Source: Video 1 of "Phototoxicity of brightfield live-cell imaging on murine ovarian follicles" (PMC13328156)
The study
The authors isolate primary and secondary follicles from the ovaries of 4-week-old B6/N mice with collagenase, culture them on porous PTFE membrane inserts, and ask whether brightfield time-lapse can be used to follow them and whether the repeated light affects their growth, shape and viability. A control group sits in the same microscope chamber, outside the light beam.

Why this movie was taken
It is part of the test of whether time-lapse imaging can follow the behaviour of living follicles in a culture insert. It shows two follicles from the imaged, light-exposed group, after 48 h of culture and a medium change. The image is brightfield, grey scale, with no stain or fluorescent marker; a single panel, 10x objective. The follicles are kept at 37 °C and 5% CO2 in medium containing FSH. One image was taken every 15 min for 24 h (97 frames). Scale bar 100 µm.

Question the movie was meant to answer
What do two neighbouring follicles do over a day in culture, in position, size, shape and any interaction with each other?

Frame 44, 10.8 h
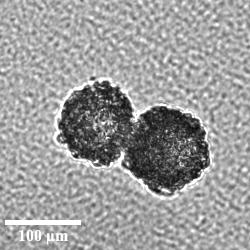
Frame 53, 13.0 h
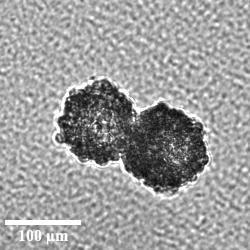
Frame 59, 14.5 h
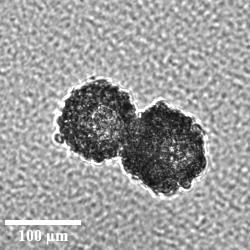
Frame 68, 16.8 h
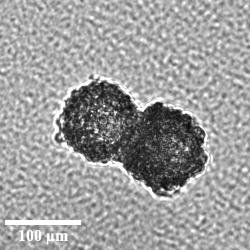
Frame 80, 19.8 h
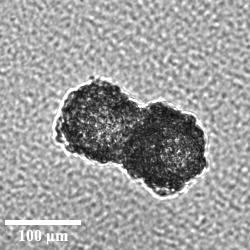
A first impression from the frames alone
Approach stops at about 14 h while the neck keeps filling: two separable phases of joining. Seen: the larger follicle's body draws in about 5 µm between roughly 9 and 14 h, then the pair's length holds. The contact still widens from about 55-60 to 75-80 µm, by filling of the notches. Inference: a pull on whole bodies and a later migration or spreading of outer cells may be distinct processes. Simple overlap of two spheres of this size would give a contact of only about 45 µm. Stiff follicle cores or intact basement membranes could stop coalescence while surface cells go on joining, unlike a plain cell spheroid. Caveat: one pair, and a 2D projection in which spreading or overlap in depth could mimic filling.

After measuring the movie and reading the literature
Two follicles nearly stop approaching; junction still widens
In the one filmed pair, two touching mouse ovarian follicles draw together by a few micrometres and then nearly stop, while the junction between them keeps widening from about 50 to 76 µm by filling in at its edges.

This rests on one pair (1 of 1). The other movie has no touching follicles, and no test of cause could be run.

Two follicles about 100 and 105 µm across start almost touching and end as a peanut shape. The first reader proposed that their approach stops at about 14 h while the junction keeps filling, and that these may be distinct processes.

The junction part is firm. After drift correction the neck widens from 51 to 76 µm between 14 and 24 h at three thresholds. Overlap of circles fitted to the far sides would give only 41-45 µm, so rigid bodies overlapping in depth cannot explain it. Area outside those circles rises from 222 to 637 µm² at the neck, and little elsewhere.

The stop is softer. Far-side fits put the centres at 97, 93 and 94 µm at about 9, 14 and 23 h, with the best break at 12.25 h. Synthetic pairs show a filled notch does not bias this fit. But of four versions of the fit, two show no later trend and two show a slow approach of about 0.5 µm/h; pair length also creeps down by 2 µm. 'Nearly stops' is what I keep. Even the least favourable full-outline value, 88 µm, is well above the 73-75 µm that a liquid-like pair would need at this neck width, so the pair does not round up like a drop.

The interpretation is partly supported. Outline approach and neck growth do come apart. But the neck grows continuously from about 6 h and slows near 19 h, so nothing starts at the stall; one process, surface cells filling a cleft with a small early pull, fits as well. Stiff, still cores are not shown. The light inner zone of the smaller follicle has its far boundary move about 11-14 µm seaward, 7-10 µm of it after 12-16 h, at three intensity levels, without a lasting mirror shift in the larger follicle. That could be real displacement, rotation, or partly optics. Which cells fill the notch, and whether by migration, division, swelling or light-induced loosening, is untested.

The source paper says nearby follicles 'grew together' and shows this pair at four times; its other data figures hold no pair. Slow, incomplete fusion is known in cell spheroids with dense, matrix-rich surfaces (PMC7387529). What is left as new is a measured case in follicles, from one pair: modest. More pairs, labelled follicles in 3D and laminin or collagen IV at the seam would decide.

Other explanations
1. One continuous coalescence that slows, partly masked by growth (about 20%). For: slow approach in 2 of 4 fits and in length; area +3% over 14-24 h. Against: 6% volume growth adds only about 3 µm to the predicted distance, and the gap is 12-19 µm.
2. Rigid bodies overlapping in depth (about 5%). Against: overlap of circles bounds the neck at 41-45 µm. Cells spreading above or below the seam are not excluded.
3. Local division or swelling at the seam as a contributor (about 25%). For: the neck band (2952→3396 µm²) takes most of the area gain. Against: far lobes hardly grow. Cells were not tracked.
4. Segmentation or halo artefact for the neck (<3%): three thresholds agree and the clefts visibly fill.
5. Light damage loosening outer cells (about 15% contributor). For: the paper finds V3+V4 35% in light against 12% in dark. Against: no unlit pair to compare.
6. Light-zone shift is optical, from loss of the dark rim at the joined side (about 40% of that sub-finding). For: the inner boundary moves most. Against: the far boundary moves at all three levels; the larger follicle shows no lasting mirror shift. Rotation of the smaller follicle is a further option.

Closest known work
Nearest opened: PMC7387529, spheroid fusion beyond the liquid drop. Same: neck growth in joining tissue balls; matrix-rich, densely packed surfaces slow fusion and give elongated intermediates; in mixed pairs cells are proposed to migrate over the partner's surface. Differs: cultured cell spheroids; neck radius is fitted, with no centre-distance record in the parts read. Left as new: the same kind of incomplete joining, measured in one pair of ovarian follicles, with neck width and centre distance followed separately.
PMC9461702 (opened): automated doublet area, contact length, doublet length, angle; maturation slows fusion; notes that length mixes growth and fusion. Same measurements, other tissue.
PMC8596109 (opened): cartilage pellets fuse by outgrowth, stromal pellets by migration; both modes known.
PMC13328156 (source, opened): this pair 'grew together', no kinetics.
PMC3033320 (opened): mouse follicles cultured singly keep theca layers and basement membrane; no pairing.
PMC4463412 (opened) and PMC12688028 (opened): grouped follicles kept apart; no joining described in passages found.
PMC10483614 (abstract only): cancer clusters coalesce by outgrowths.
Ten searches found no measured joining of intact follicles; only open titles and abstracts were covered.

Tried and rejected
Whole-outline circle fits show continued slow approach (-0.51 µm/h); they are down-weighted because they include the filled notch, but not dismissed. Shortest far arcs (-10 px) also show approach (-0.48), so a complete stop was dropped. Texture tracking abandoned: correlation 0.55-0.63, shifts 0-2 px. Rigid overlap in depth rejected by chord geometry. Drift, splicing and threshold artefacts rejected. A light-zone shift at level 100 in the larger follicle was unstable and not used.

